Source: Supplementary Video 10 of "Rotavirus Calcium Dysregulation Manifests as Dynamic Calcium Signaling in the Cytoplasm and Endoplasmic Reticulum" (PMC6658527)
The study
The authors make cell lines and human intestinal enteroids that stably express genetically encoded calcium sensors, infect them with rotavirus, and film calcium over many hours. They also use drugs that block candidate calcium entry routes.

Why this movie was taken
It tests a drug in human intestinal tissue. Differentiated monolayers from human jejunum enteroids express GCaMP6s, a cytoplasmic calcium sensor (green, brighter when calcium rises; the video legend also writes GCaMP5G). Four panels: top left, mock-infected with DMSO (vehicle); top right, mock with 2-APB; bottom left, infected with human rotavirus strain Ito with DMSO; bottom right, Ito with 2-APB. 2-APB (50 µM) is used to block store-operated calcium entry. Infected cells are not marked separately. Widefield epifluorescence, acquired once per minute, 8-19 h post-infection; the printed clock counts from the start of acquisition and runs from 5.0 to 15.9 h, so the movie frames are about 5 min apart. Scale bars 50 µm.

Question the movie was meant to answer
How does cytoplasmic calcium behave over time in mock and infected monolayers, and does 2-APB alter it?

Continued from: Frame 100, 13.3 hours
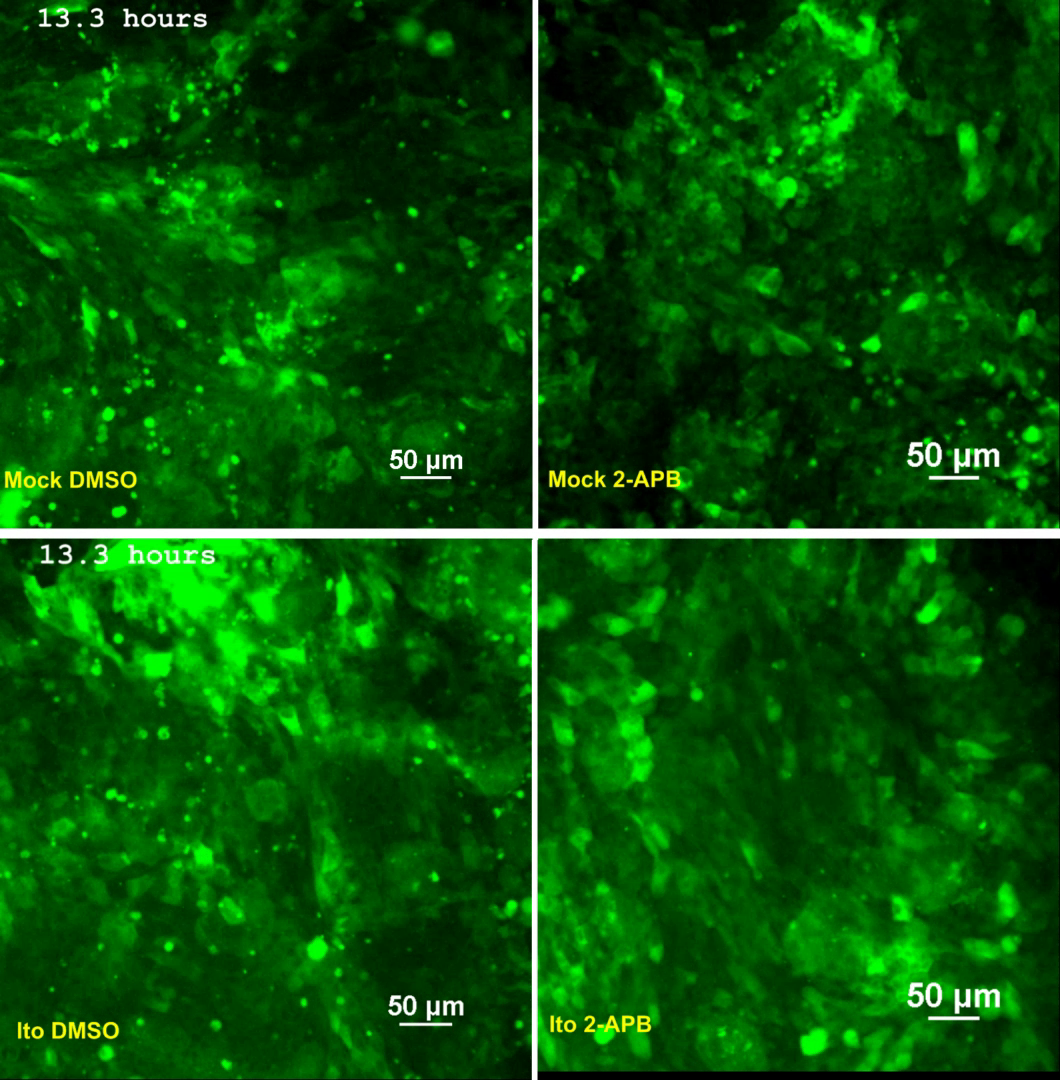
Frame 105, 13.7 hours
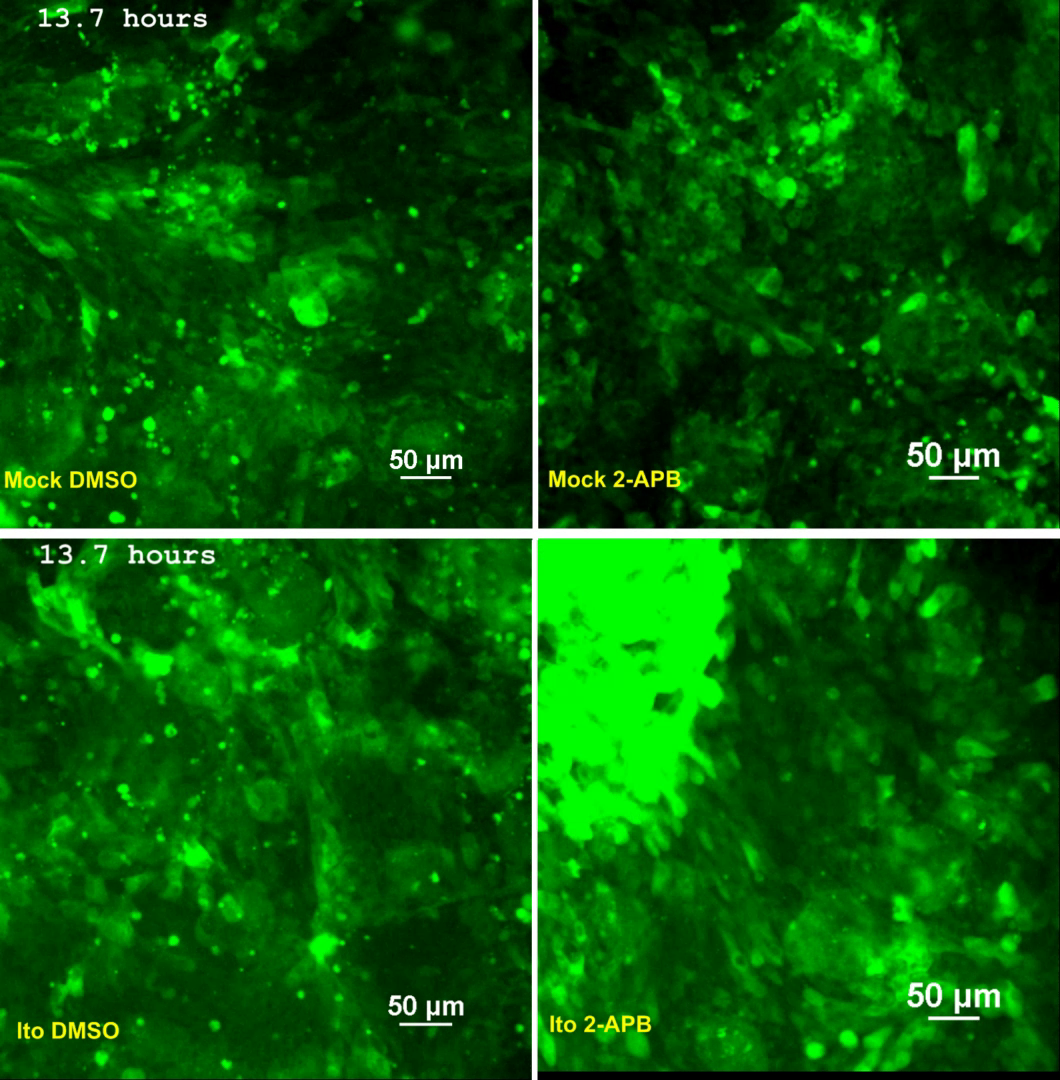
The 2-APB-treated infected epithelium launches another sheet-sized calcium wave, about 1.6 h after its last, so the drug does not cap wave size. In Ito 2-APB, cells across at least 200 by 300 µm, cut off by two field edges, saturate GCaMP6s at 13.7 h, covering almost all the ground of the 8.0 h sheet. Only a few slender cells near the column brightened one frame earlier, perhaps an early or unrelated response. The wave engulfs that column, and a few dim cells inside the sheet and a ragged margin again suggest unequal sensitivity to ADP. Such strong responses probably draw mainly on ER stores, with little need for Orai.

In Ito DMSO, the 13.3 h sheet clears within a frame as adjacent edge cells saturate. At 13.5 h a fan of cells about 180 µm across fires and recovers by 13.6 h. It lies beside the compact cell that has been bright since 13.2 h and remains so, a candidate source, although nearness does not prove it.

In mock DMSO, the rounded mid-monolayer cell brightens again at 13.4 h and stays high through 13.7 h, one of its longer responses. Mock 2-APB shows only a small brightening at one edge.

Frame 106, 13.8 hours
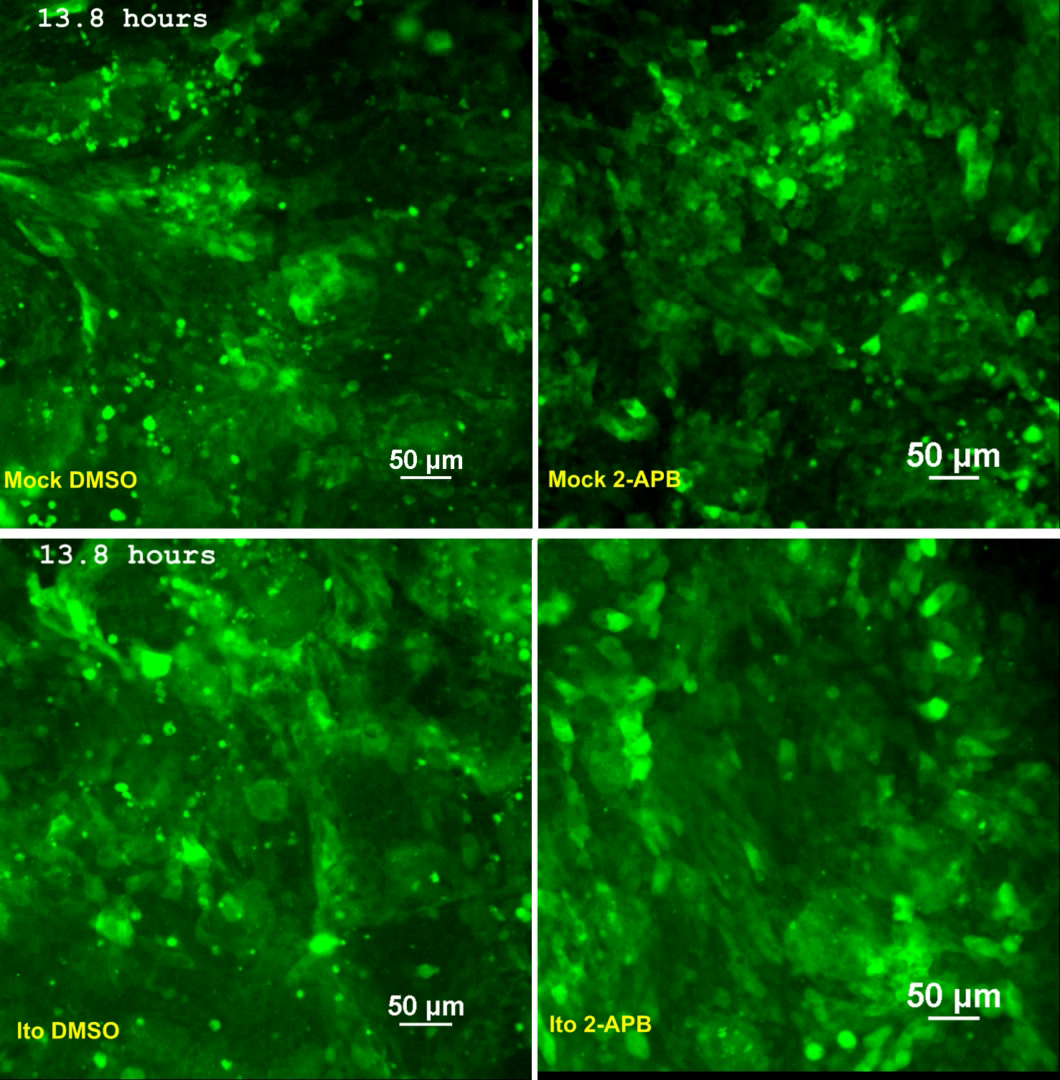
The 2-APB-treated infected cells end their sheet-sized wave within about 5 min, so pumps still clear a near-maximal calcium load at this late stage. Almost all of the sheet that saturated GCaMP6s in Ito 2-APB is near baseline, and its cells remain in place, so the wave did not visibly destroy the tissue. The column stands out again at its brightness before the wave, with a few scattered cells. That fits high sensor expression or lasting raised calcium, which brightness alone cannot separate. Two separate cells across the monolayer also flash, well beyond the sheet's margin, probably independently.

Ito DMSO shows only single-cell and small-group activity, including a compact group that newly brightens. The compact cell bright since 13.2 h remains so.

In mock DMSO, the rounded cell dims only partly and keeps its outline, as expected of a cell clearing a long response rather than rupturing. Mock 2-APB fires a group about 40 µm across, another local burst without infection.

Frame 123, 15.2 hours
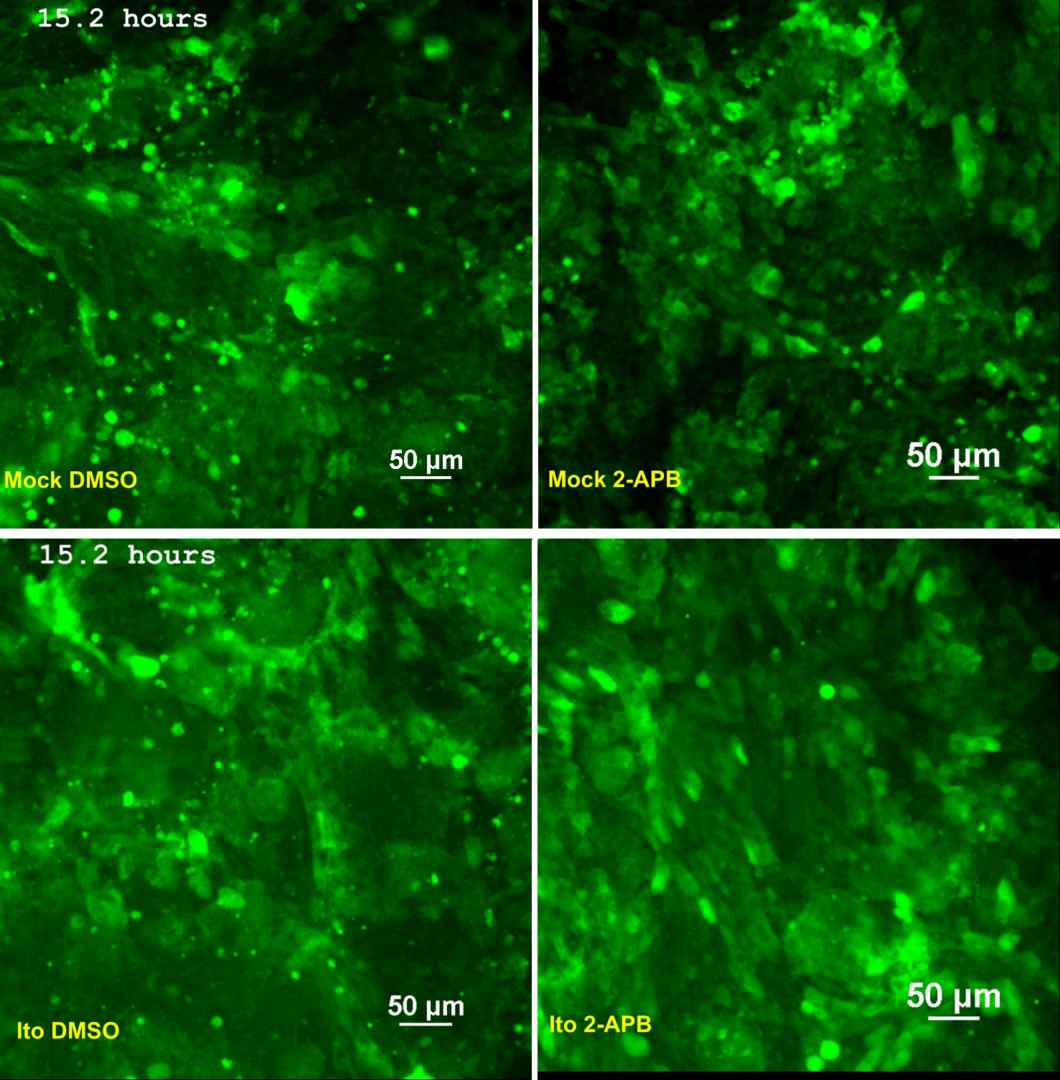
The infected, vehicle-treated epithelium fires its broadest wave yet. In Ito DMSO, one corner group fires just after 13.8 h and the recurring corner saturates GCaMP6s at 14.0 h. At 14.9 h, cells across 300 µm or more, cut off by the field edge, light up as a saturated core with radiating fingers and a dimmer arc of responders beyond. This fits ADP diffusing outward and weakening with distance. The wave is centred within about 20 µm of the compact cell that brightened at 13.2 h. That cell had been fading since about 14.0 h and is almost at its old level by 15.2 h, when the sheet has recovered. It is a candidate infected source that then recovered or lost its sensor, though the location could be coincidental.

Ito 2-APB fires another corner sheet, at least 160 by 170 µm, just after 13.8 h, over ground that fired two frames earlier, so these cells can respond twice within about 10 min under the drug. A small edge group follows at 14.4 h, then only single cells or small clusters. Its column dims, so high sensor expression alone does not explain its earlier brightness.

The mock DMSO rounded cell keeps flashing, and elongated cells across about 100 by 175 µm rise modestly at 15.1 h. In mock 2-APB activity stays low.

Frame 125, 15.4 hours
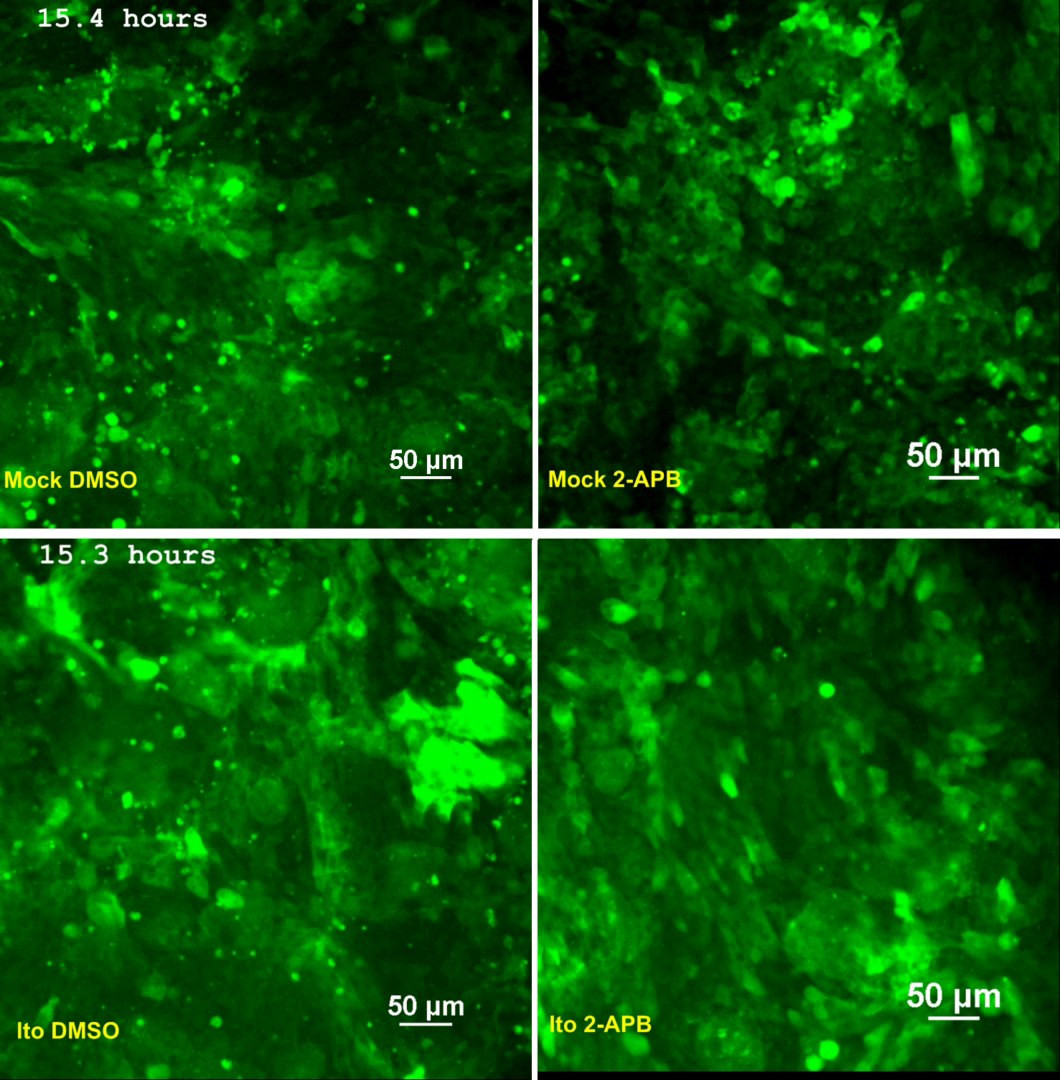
The infected, vehicle-treated epithelium fires again from another territory soon after its broadest wave. In Ito DMSO, a group of cells about 120 by 150 µm beside the dim area saturates GCaMP6s at 15.3 h, having been near baseline one frame (about 5 min) earlier. Unlike the 14.9 h wave, this one has a sharp, ragged edge with little graded response beyond it. The wave may have been caught while still spreading, or the neighbours may respond poorly to ADP. A small group inside the territory was already moderately bright beforehand; it could include the infected source, but a steady signal may only reflect sensor expression.

Ito 2-APB launches no group response. Several slender cells near its column dim by 15.3 h, and then a single slender cell flashes, so individual cells still mobilise calcium under the drug.

In mock DMSO, the mid-monolayer site loses its brightest signal over the two frames, another local rise that ends without recruiting a sheet. Mock 2-APB stays quiet apart from an elongated cell brightening slightly.

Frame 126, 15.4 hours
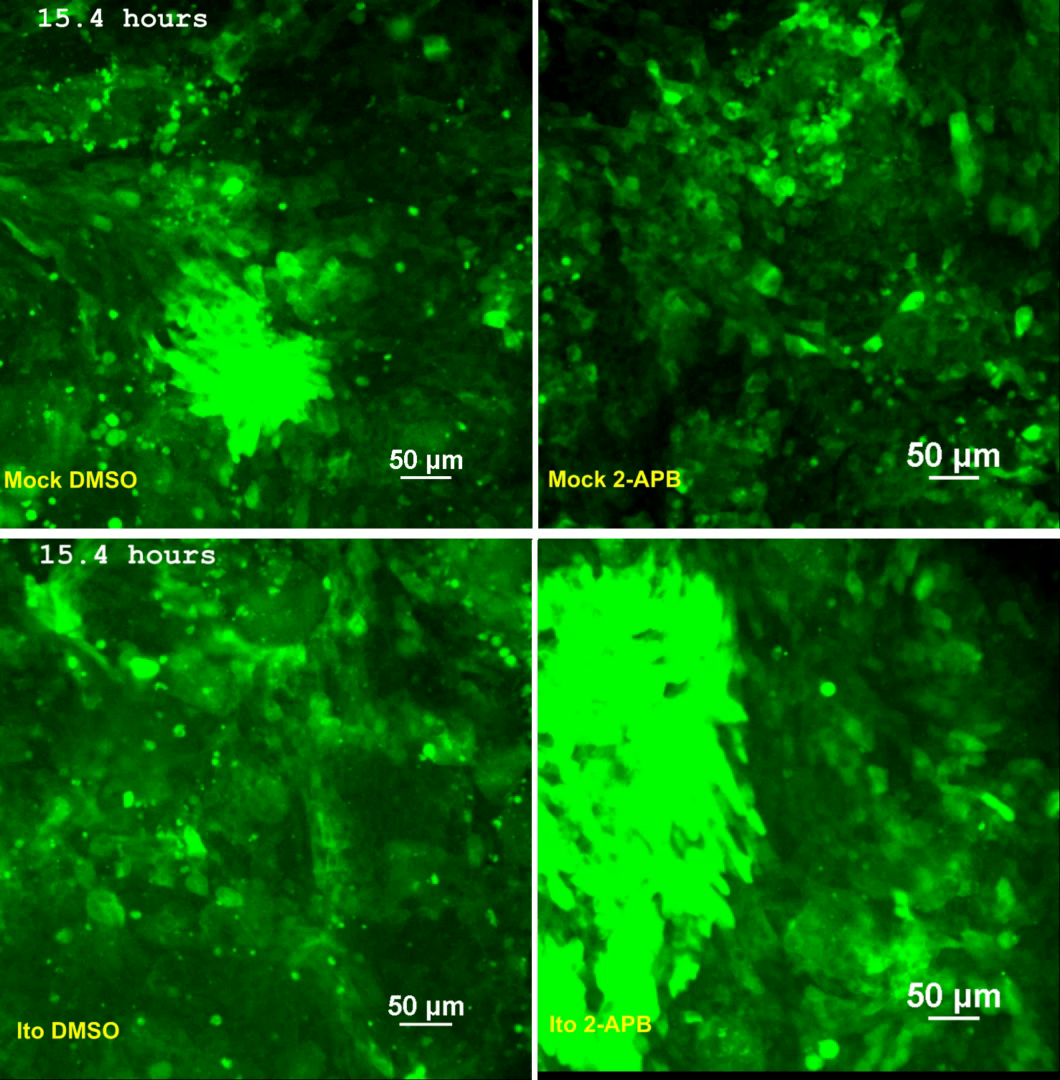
Both the 2-APB-treated infected epithelium and the uninfected vehicle control launch sheet-sized calcium rises within one frame, about 5 min. In Ito 2-APB, cells over at least 220 by 500 µm, cut off by two field edges, saturate GCaMP6s, the largest event so far in any panel. The sheet again engulfs the column, leaving a few dim cells inside and slender responders along its margin, as expected if a messenger such as ADP reaches cells of unequal sensitivity. Orai entry is probably dispensable for launching such waves, though block may be incomplete.

In mock DMSO, a rosette roughly 170 by 200 µm saturates with radiating fingers. This corrects my view that large sheets occur only with infection: the wave machinery belongs to the epithelium, and infection probably triggers it more often. The rosette covers small bright bodies, so ATP or ADP from a dying cell is a possible trigger, but a guess.

The Ito DMSO territory recovers, leaving a small moderately bright group. Mock 2-APB dims slightly.

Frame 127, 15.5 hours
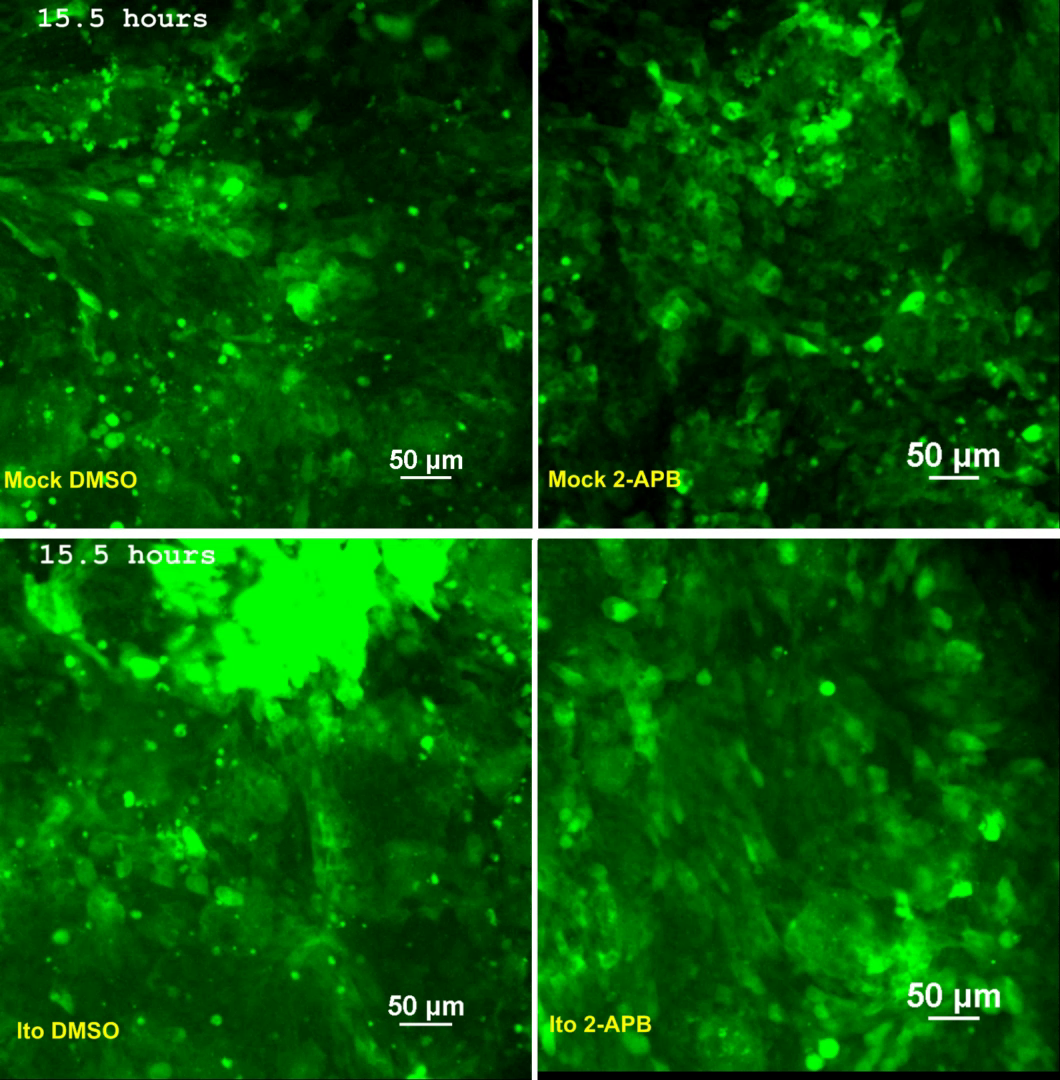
The epithelium clears two sheet-sized calcium loads while a third wave starts elsewhere. In Ito 2-APB, the whole sheet that saturated GCaMP6s is near baseline about 5 min later. Its cells are still in place, and the column is again moderately bright. The mock DMSO rosette clears equally fast. The rounded cell at its former margin, which was dim during the rosette, now brightens, so it is firing anew, probably in its own cycle, rather than recovering late. Rapid clearance is therefore a general property of these cells, probably SERCA and plasma-membrane pumps at work. Any smaller effect of infection or 2-APB on recovery is hidden by the sampling.

Ito DMSO fires across roughly 290 by 190 µm, cut off by the field edge, over the territories that fired at 7.3 and 13.3 h. The wave overlaps the band of cells that was moderately bright one frame earlier, which could lie near an infected source, though steady brightness may only reflect sensor expression. Beyond its ragged edge neighbours barely respond, so the wave may still be spreading.

In mock 2-APB, only a few cells brighten slightly.

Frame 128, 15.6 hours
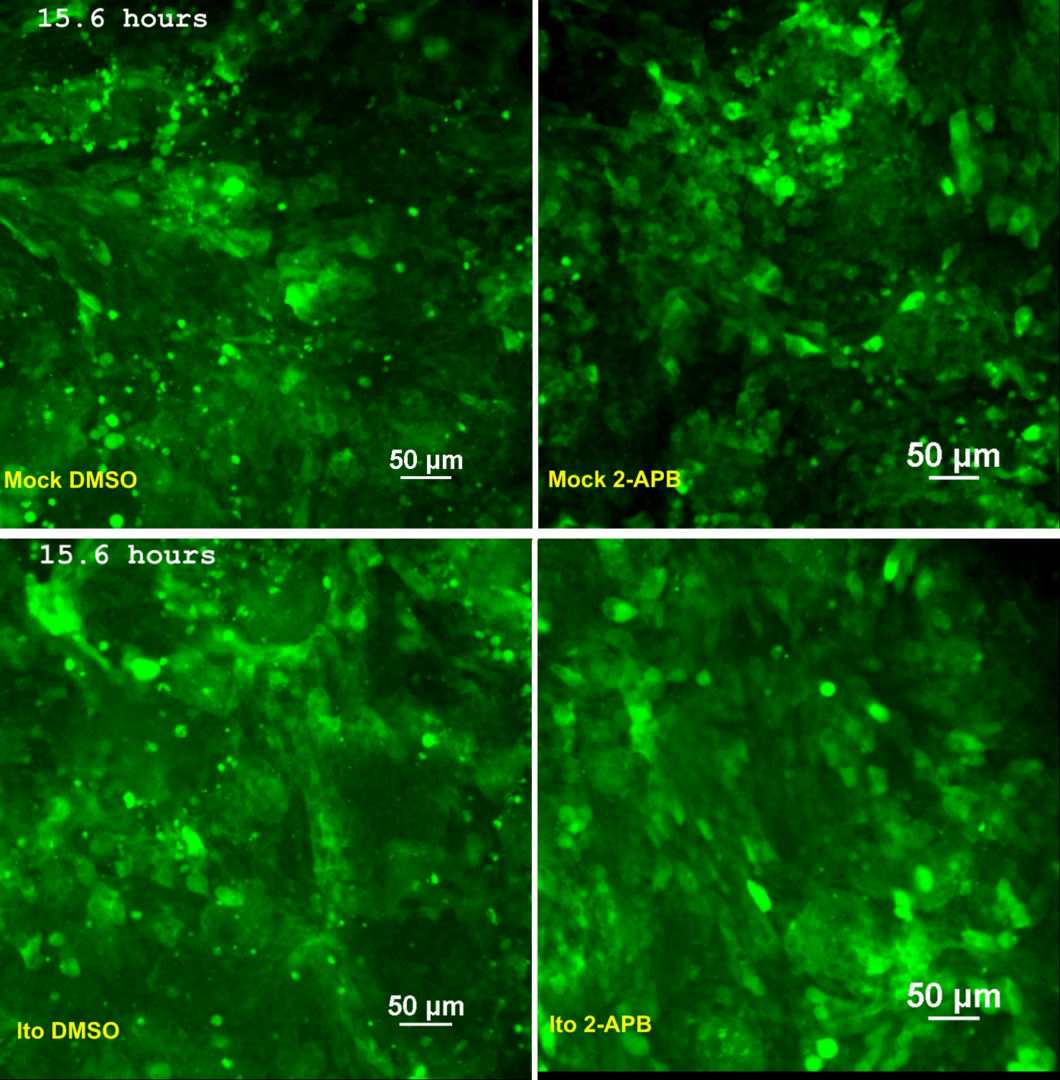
The infected, vehicle-treated epithelium clears its sheet-sized calcium load within about 5 min. In Ito DMSO, the area that saturated GCaMP6s at 15.5 h is near baseline, exposing a round, dim patch of tissue roughly 80 µm across, edged by the moderately bright band. The wave's saturated core covered this patch, so its cells probably hold sensor and respond strongly despite low resting signal, though out-of-focus glow may contribute. The band's return to its earlier brightness gives no new support for a source there. A group beyond the former margin brightens further, either responding late or firing separately; any spread between is hidden by the sampling.

In Ito 2-APB, several separated slender cells flash and the column brightens slightly, without recruiting a sheet. Cells thus still mobilise calcium individually soon after the 15.4 h wave, under the drug.

Mock DMSO's bright group persists, slightly smaller; in mock 2-APB one small cell brightens beside the elongated cell.

